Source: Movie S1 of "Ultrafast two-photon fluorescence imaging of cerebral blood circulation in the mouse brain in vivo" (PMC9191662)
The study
The authors add an ultrafast line-scanning module (FACED) to a two-photon fluorescence microscope and use it to film blood flow in the cortex of living, head-fixed mice through a cranial window, in vessels of different sizes and depths.

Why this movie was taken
It is an example of full-frame 2D recording in large pial (brain surface) vessels of an awake wild-type (C57BL/6J) mouse; another legend calls the same site a venous junction. A dextran-conjugated dye (FITC or Rhodamine B; which one is not stated here) injected into the blood labels the plasma, which appears bright. Red blood cells are unlabelled and appear dark. Two panels show the same recording: right ("kHz"), frames acquired at 1,000 per second; left ("100 Hz"), the same data binned in time to 100 frames per second. The printed clock runs from 0.000 to 4.986 s. Field of view about 50 × 100 µm; no scale bar. Many stored frames may be repeats.

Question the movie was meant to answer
What can be seen of the blood cells and their movement in these vessels at each of the two frame rates?

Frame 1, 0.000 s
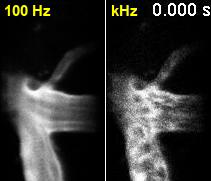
This is a junction of surface veins in an awake mouse's cortex. Pial venules collect blood that has passed through the capillaries and merge it into larger veins. Here a trunk about 17 µm across, an equally broad side branch (19–20 µm) and a thin vessel about 5 µm wide, one red cell across, meet beside a broad out-of-focus vessel. Dextran-dye marks the plasma, and the red cells, which exclude it, appear as moving shadows. The recording tests whether single cells can be followed: at the 2–3.5 mm/s measured for this junction, a cell moves 2–3.5 µm in 1 ms but 20–35 µm in 10 ms, several times its own diameter of about 6 µm.

The vessels are open and filled with plasma and cells. At 1 kHz, dark patches about the size of a red cell are separated by plasma in the trunk, while the side branch shows streaks along its axis, probably crowded or edge-on cells. Over 10 ms these patches blur into smooth lengthwise bands, as expected if cells keep to lanes in laminar flow. Bright margins suggest plasma-rich layers at the walls. A rounded dark notch at the upper junction survives the averaging, so it is probably tissue or a stationary cell. One frame cannot give flow direction.

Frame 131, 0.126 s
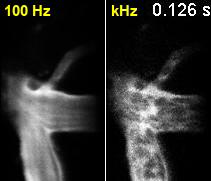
Blood from the trunk, the side branch and the thin vessel all runs into the junction and leaves through the out-of-focus vessel, so this is a venous confluence. Pattern displacements over 2 ms, measured from 0.024 s on, give about 2 mm/s up the trunk toward the junction, 2.6–3.5 mm/s in the side branch and 1.5–1.8 mm/s down the thin vessel. At 0.024–0.028 s a bright plasma gap in the trunk moves about 10 µm toward the junction in 4 ms. Samples 20 ms apart are 40–70 µm of flow apart, so each shows largely new blood.

Walls and calibre do not visibly change over 126 ms. That spans about one and a half heartbeats, if the 86 ms rhythm in flow speed is the pulse; in awake mice the heart beats at 7–13 Hz (PMC6893036).

The averaged lanes shift: the side branch's bands fade, and a dark lane becomes clearer beside the trunk's wall-side plasma layer, so lanes reflect which cells are passing. Bright plasma at the mouth of the side branch drifts on with the stream and is a passing gap. In the thin vessel, dark gaps interrupt the plasma, consistent with cells passing singly.

The notch stays put, favouring tissue. The side branch does carry the faster blood, but rounded shadows also appear there briefly, so its streaks are not a measure of speed.

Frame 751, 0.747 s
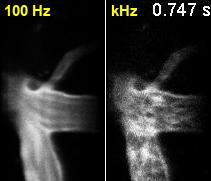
Red cells pass through the junction unevenly, with crowded stretches alternating with plasma-rich ones. At 1 kHz, a dark band now spans most of the trunk just beside the mouth of the side branch, between two bright plasma patches. It is probably several red cells travelling side by side. Averaging over 10 ms carries these groups about 20 µm along the trunk and turns them into lengthwise streaks, hiding the gaps.

The averaged lanes reveal the flow paths. Branch lanes bend past the inner corner toward the out-of-focus vessel, and trunk lanes run up beside them, so the two streams merge side by side; the branch does not empty down the trunk. A plasma-rich streak runs along the trunk's middle, but such streaks come and go.

The plasma layer on the side branch's upper wall broadens to several micrometres around 0.6–0.7 s and is thin again by 0.747 s, so red cells left this wall for about 0.1 s and then returned.

Flow speed rises and falls together in branch and trunk about every 86 ms, by some 8% in the branch and 5% in the trunk, probably the heartbeat still reaching these venules. Calibres hold over roughly seven such beats. The bright plasma at the branch mouth shifts and fades as gaps pass, while steady plasma lies along the wall beside the notch.

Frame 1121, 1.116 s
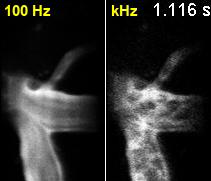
Two streams meet at the inner corner and continue side by side with little mixing. After 10 ms averaging, a thin plasma-rich seam runs obliquely from the corner into the junction, toward the out-of-focus vessel on its far side. It is present in most samples since the recording began. The measured flow fits it: trunk blood next to the seam climbs steeply, branch blood next to it runs almost along the branch, and the motion on the seam itself is intermediate, about 45° and parallel to the seam, at close to 2 mm/s. Such a seam would form when the plasma layers along the two walls leave the corner together, as expected at a venous confluence.

Red-cell traffic stays uneven. At 1 kHz, rounded shadows of roughly single-cell size stand apart in plasma at the junction and in the side branch; averaging merges them. The trunk's central plasma streak has faded, so it was transient. The plasma layer along the branch's upper wall, thin from 0.75 to 0.9 s, has broadened again. It is broad upstream of the thin vessel's mouth, where that vessel's blood cannot reach, so the branch's own plasma supplies it. Calibres hold.

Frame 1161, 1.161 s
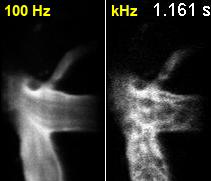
A plasma-rich stretch travels up the trunk's corner-side wall and feeds the seam between the two streams. In the averaged images the trunk's wall layer brightens to about one and a half times its usual level at 1.152 s, about 10–15 µm before the corner; by 1.161 s that stretch of wall is ordinary again and the seam has widened into a bright wedge at the corner. This order, wall first and seam about 9 ms later, fits the trunk's flow toward the junction of about 2 mm/s and supports the seam's origin in the wall layers. The seam can be traced, sometimes faintly, throughout these 45 ms, although the red-cell shadows around it change every 9 ms. At 1 kHz, plasma-rich strips fill the neighbouring trunk where a crowded group of cells lay about 18 ms before, the same cell-poor stretch.

In the side branch, shadows alternate between thin streaks and rounded patches within tens of milliseconds. The pulse changes branch speed by only about 8%, so crowding, or disc-shaped cells seen edge-on, are likelier causes.

In the thin vessel a dark gap breaks the plasma near its mouth, consistent with one red cell passing into the junction. Averaging erases it. Vessel calibres hold.

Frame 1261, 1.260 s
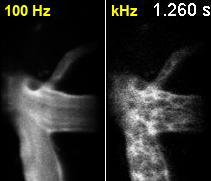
A second, stronger plasma-rich stretch passes from the trunk's corner-side wall into the seam between the streams. The wall layer brightens at 1.233 and 1.242 s, the averaged seam becomes a broad bright band from the corner at 1.251 s, one of its strongest in the movie, and by 1.260 s both are dim and the seam has broken into fainter streaks. At 1 kHz a knotted plasma strip still follows its path. The boundary therefore persists while its brightness depends on what the wall layers deliver, with passing red cells thinning or splitting its plasma.

In the trunk, a rounded shadow roughly 10 µm across, rimmed by plasma, appears at 1.242 s. At about 2 mm/s it would have left the trunk within 18 ms, so its absence then says nothing about what it was. A tight red-cell cluster is likelier than a single leukocyte, but the size alone cannot decide; averaging hides it.

The averaged side branch becomes finely striped, probably because successive cells follow similar lanes. In the thin vessel, a dark core between brighter edges appears around 1.2 s, consistent with red cells travelling centrally inside a plasma sleeve. Calibres hold.

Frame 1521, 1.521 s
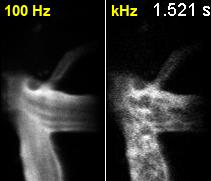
Side-branch blood shows its layered path through the junction: by 1.521 s the averaged branch has separated into dark cell-rich and bright plasma-rich lanes that bend together toward the out-of-focus vessel, which drains both streams. Their plasma seam keeps varying, thick at 1.305 s, drawn into fine strands by 1.386 s, and interrupted by a dark, roughly cell-sized shadow at the corner at 1.521 s. Seam brightness is essentially new every 18 ms, so these are successive parcels of blood and not a slow change.

From about 1.43 s the plasma layer along the branch's upper wall thickens and extends well away from the junction, after a broad spell near 1.13 s and a thin one around 1.26–1.42 s. The thin vessel keeps its usual average brightness meanwhile, and its blood enters downstream of this part of the branch, so it cannot feed the layer; red cells shifting away from the branch wall, or a cell-poor stretch passing, is likelier.

A second plasma-rimmed shadow about 10 µm wide appears in the trunk at 1.386 s and is gone by 1.431 s, as flow of about 2 mm/s would ensure; it is again either a red-cell cluster or a leukocyte. Calibres hold.

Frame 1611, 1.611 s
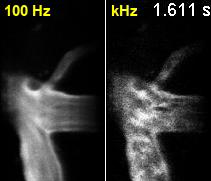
Red cells have moved back into the wall-side plasma layer at the top of the side branch. That layer stays thick from 1.521 to 1.593 s, then within 9–18 ms shrinks to a thin line along the branch wall, with cell-dark streaks just beneath it. It had lasted about 160 ms. At the branch speeds measured earlier some 400–550 µm of blood passes in that time, perhaps 200 µm close to the wall, so one short plasma gap is unlikely. A long cell-poor run along this wall fits, and its abrupt end is what a carried boundary would give; a sideways shift of the branch's red cells is also possible. Bright plasma still lies beside the notch.

The trunk briefly carries more plasma: at 1.593 s its averaged stream shows bright strands converging past the inner corner beside a darker branch stream. By 1.611 s this contrast has faded and the branch is finely striped.

Another plasma-rimmed shadow about 10 µm wide appears in the trunk at 1.611 s. Its mottled interior and such frequent recurrence favour red-cell clusters over leukocytes. Calibres hold, and trunk and thin-vessel blood still run into the junction at about 2.1 and 1.7 mm/s.

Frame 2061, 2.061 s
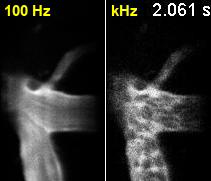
Red cells have again left and partly re-entered the wall-side plasma layer of the side branch. That layer is fairly thin around 1.7 s, thickens from about 1.836 s, is broadest at 1.989 s and narrows along the branch by 2.061 s, while plasma stays bright at the thin vessel's mouth. Earlier broad spells centred near 0.63, 1.13 and 1.53 s, so they have come roughly every half second. A slow modulation of inflow by breathing, about 2.5 Hz in resting awake mice (PMC6893036), could cause this; irregular red-cell supply is still possible.

At 1.836 s plasma separates rounded shadows about 6 µm across at the junction, the best single-red-cell candidates so far. Farther along the branch the shadows remain streaky. Branch blood does slow on entering the junction, from about 3 to 2.2 mm/s when measured in the first second, so cells may spread and turn there. Averaging over 10 ms erases them.

The averaged seam is a sharp line from the inner corner by 2.061 s, supporting a persistent boundary between the two streams. In the trunk, red-cell groups now alternate with crosswise plasma gaps. Calibres hold.

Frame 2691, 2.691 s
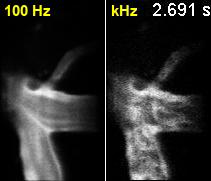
Red cells again leave the upper wall of the side branch, while the boundary between the two streams repeatedly loosens and re-forms. The averaged seam splits into curved strands at 2.268 s and is faint at 2.376 s. A plasma-rich stretch then comes up the trunk's corner-side wall at 2.457 s and brightens the corner and seam at 2.466 s before both fade by 2.484 s. At 2.691 s the seam is a sharp line meeting the trunk's wall plasma at the inner corner. The wall-first order again supports its origin in the wall layers.

The branch's upper plasma layer is thin for most of 2.06–2.46 s, broad and diffuse from about 2.47 to 2.65 s, and still sharply bright in the sample at 2.691 s. Its centre near 2.56 s follows the previous one at 1.99 s by about 0.57 s, so the half-second recurrence continues, loosely.

At 2.376 s, rounded shadows about 6 µm across appear well inside the branch too, so slowing at the junction is not needed for cells to look round. At 2.484 s a plasma-rimmed shadow about 10 µm wide recurs in the trunk. Calibres hold.

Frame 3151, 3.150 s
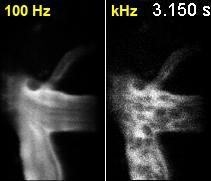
Red cells are entering the zones usually held by plasma. At 1 kHz, an elongated shadow about 7 µm long and 3 µm wide, consistent with a disc-shaped red cell seen tilted, lies in the wall layer near the thin vessel's mouth at 2.916 s. At 3.150 s a rounded, plasma-rimmed shadow of about 5 µm sits at the inner corner, a strong single-cell candidate. In that sample the averaged seam, fairly sharp at 2.997 and 3.069 s, is a diffuse patch. At about 2 mm/s one such cell clears its own length in 2–3 ms, so it could not by itself blur a 10 ms average; several cells passing the corner in turn probably did. Neither shadow survives averaging as a distinct cell.

The branch's upper plasma layer is mostly thin from 2.8 to about 3.0 s, then broadens by 3.150 s with a dark shadow inside it. Broadening therefore need not mean a cell-free layer; plasma and cells can mingle there. In the thin vessel, the dark core between plasma edges returns by 3.150 s, its blood still running into the junction. Calibres hold.

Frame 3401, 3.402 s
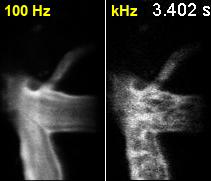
Red cells move up the trunk in uneven groups, toward the junction at about 2.1 mm/s, while fresh plasma keeps redrawing the boundary between the two streams. The averaged seam, diffuse at 3.150 s, is an oblique line from the inner corner by 3.195 and 3.231 s, loosens into strands around 3.276 s, and is distinct again at 3.321 and 3.402 s. Each 10 ms average holds an almost new parcel of blood, so such quick recovery is expected.

At 1 kHz, plasma gaps between the trunk's red-cell groups lie across the vessel, as in the ladder-like pattern at 3.357 s. Some arch toward the junction at 3.231 and 3.321 s, that is, downstream, as faster flow at the vessel's centre would bow them, though some arches may simply rim rounded clusters. Averaging removes them.

The branch's upper plasma layer reaches one of its broadest states at 3.23–3.25 s, then red cells re-enter it by 3.276 s. By 3.402 s the layer appears as two fine lines, probably with red cells between them, and plasma also lines the branch's lower wall. Calibres hold.

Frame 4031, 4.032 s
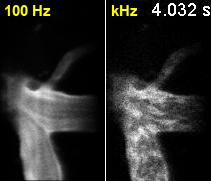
Branch and trunk blood keep sharing the junction while the plasma boundary between them is repeatedly remade. The averaged seam is strong at 3.609 and 3.717 s, fans into faint strands by 3.924 s, and is distinct again at 4.032 s. At 1 kHz that late seam is a chain of plasma patches at the inner corner, and plasma strips in the branch slant roughly parallel to it, as expected if cell-poor gaps bend with the stream toward the draining vessel.

At 3.924 s a dark shadow of about 4–5 µm sits near the corner, probably a red cell, as the averaged seam loosens. A plasma-ringed spot of about 3 µm in the trunk at 3.816 s could be a tilted or partly out-of-focus red cell. By 4.032 s a mottled, plasma-rimmed shadow 12–14 µm wide occupies the trunk, large for a circulating leukocyte and so probably clustered red cells. Averaging loses all three.

The branch's upper plasma layer stays mostly thin from about 3.3 to 3.9 s, with at most a weak broadening near 3.54 s, then broadens again by 4.032 s. The half-second recurrence is therefore loose. Trunk and thin-vessel blood still run into the junction; calibres hold.

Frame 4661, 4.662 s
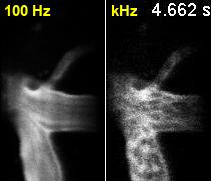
Red cells are probably entering the wall layer that feeds the boundary between the two streams, splitting it without abolishing it. The averaged seam is sharp at 4.131 s, nearly lost at 4.239 s, and back as strands by 4.347 s. At 4.662 s it forks: one plasma line comes off the inner corner, another bends in from inside the branch, with a cell-dark lane between them. This fits cells travelling close to the branch's lower wall, whose plasma reaches the seam about 9 ms later.

The branch's upper plasma layer is broad around 4.11 s and mostly thin from about 4.17 s on, with only brief broadenings, so its recurrence is no longer clear.

At 1 kHz, a dark shadow about 6 by 4 µm lies beneath the notch at 4.554 s, probably one red cell. At 4.662 s dark patches ring a plasma core in the trunk just beside the corner. The ring, about 10 µm across, is too wide for one disc-shaped red cell, and its bright centre argues against a leukocyte, so several red cells around trapped plasma are likeliest. Averaging erases it. Calibres hold, and trunk blood still runs toward the junction at about 2.2 mm/s.

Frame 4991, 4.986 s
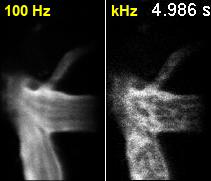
Blood still leaves the junction as two parallel streams, and the boundary between them loosens again. The averaged seam is weak at 4.770 s, clearer at 4.878 s and diffuse by 4.986 s. A cell-dark lane lies beside the trunk's plasma wall line and reaches the inner corner in all three samples. Such a lane has accompanied this wall since the first second, so red cells regularly travel just inside the trunk's wall layer, and probably thin the seam when they stray into it, as on the branch side.

At 1 kHz, a plasma-rimmed shadow about 12–14 µm wide fills the junction below the thin vessel's mouth at 4.770 s, probably clustered red cells. Likely single cells appear in the branch at 4.932 s (about 6 µm) and, elongated and oblique, in the junction at 4.986 s (about 7 by 4 µm). Averaging loses all three.

Over five seconds mean calibres change by about 1% or less, while trunk blood keeps running into the junction at about 2.1 mm/s and thin-vessel blood at about 1.7 mm/s. The 1 kHz images show individual shadows and clusters, 100 Hz mainly lanes and boundaries.

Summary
Pial venules collect blood leaving cortical capillaries. Here a trunk about 17 µm across, a side branch of 19–20 µm and a thin vessel about 5 µm wide meet in an awake mouse. Dextran-dye marks plasma, and red cells pass as shadows. All three run into the junction and drain through an out-of-focus vessel: about 2.1 mm/s in the trunk and 1.7 mm/s in the thin vessel throughout, and 2.6–3.5 mm/s in the branch in the first second, slowing to about 2.2 mm/s in the junction. Speed pulsed about every 86 ms in that second, probably the heartbeat. Calibres held throughout 0.000–4.986 s. Red-cell traffic was uneven, with crowded groups alternating with plasma gaps, as in the trunk at 3.402 s. A plasma-rich seam ran from the inner corner between the two streams in most samples. It was a bright wedge at 1.161 s, a broad band at 1.251 s, sharp at 2.061 s, forked at 4.662 s and diffuse at 4.986 s. Plasma in the two corner-side wall layers brightened it about 9 ms later; red cells probably thin or split it. The side branch's upper plasma layer also broadened repeatedly, for example near 0.63, 1.13, 1.53, 1.99, 2.56, 3.2 and 4.11 s. The notch stayed put and is probably tissue.

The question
The movie largely answers it. At 1 kHz, shadows of single-cell size can be made out, such as those about 6 µm wide at 1.836 s, the plasma-rimmed one at the corner at 3.150 s and the elongated one at 4.986 s. Clusters and crosswise plasma gaps also appear (1.611, 3.402 s). Crowded cells still often merge. Cells move 2–3.5 µm between 1 ms frames, less than their own size, so the pattern can be followed from frame to frame and gives direction and speed; in the authors' velocity map of the same recording (0.024–0.974 s) all arrows converge on the draining vessel. At 100 Hz cells move 20–35 µm within one frame and become lengthwise lanes: individual cells are lost, but average paths, the seam and plasma stretches along the walls are clearer. Single cells were not followed one by one, and branch speed after the first second was not measured.

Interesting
1. The two streams' wall plasma layers join as a seam that outlasts individual cells. Brightness of the trunk's and the branch's corner-side wall layers leads seam brightness by about 9 ms, unlike blood elsewhere in either vessel, and flow on the seam runs parallel to it. I am fairly confident of this origin. Whether cells cross it, and so how little the streams mix, would need tracking through consecutive 1 kHz frames at several depths.

2. The side branch's upper plasma layer broadens about every half second for the first three seconds, then less clearly. Breathing, about 2.5 Hz in awake mice (PMC6893036), could modulate it, but the rhythm stands out only weakly from irregular fluctuation. Red cells may shift sideways, or their supply may fall. Recording heartbeat and breathing while counting red cells upstream would separate these.

3. Plasma-rimmed shadows 10–14 µm wide recur (1.242, 1.386, 1.611, 4.032 and 4.770 s). They are probably red-cell clusters, perhaps loose aggregates or chance crowding; a leukocyte remains possible for some. Confidence is moderate. Leukocyte labelling would test identity, and following clusters at 1 kHz would show whether they hold together.

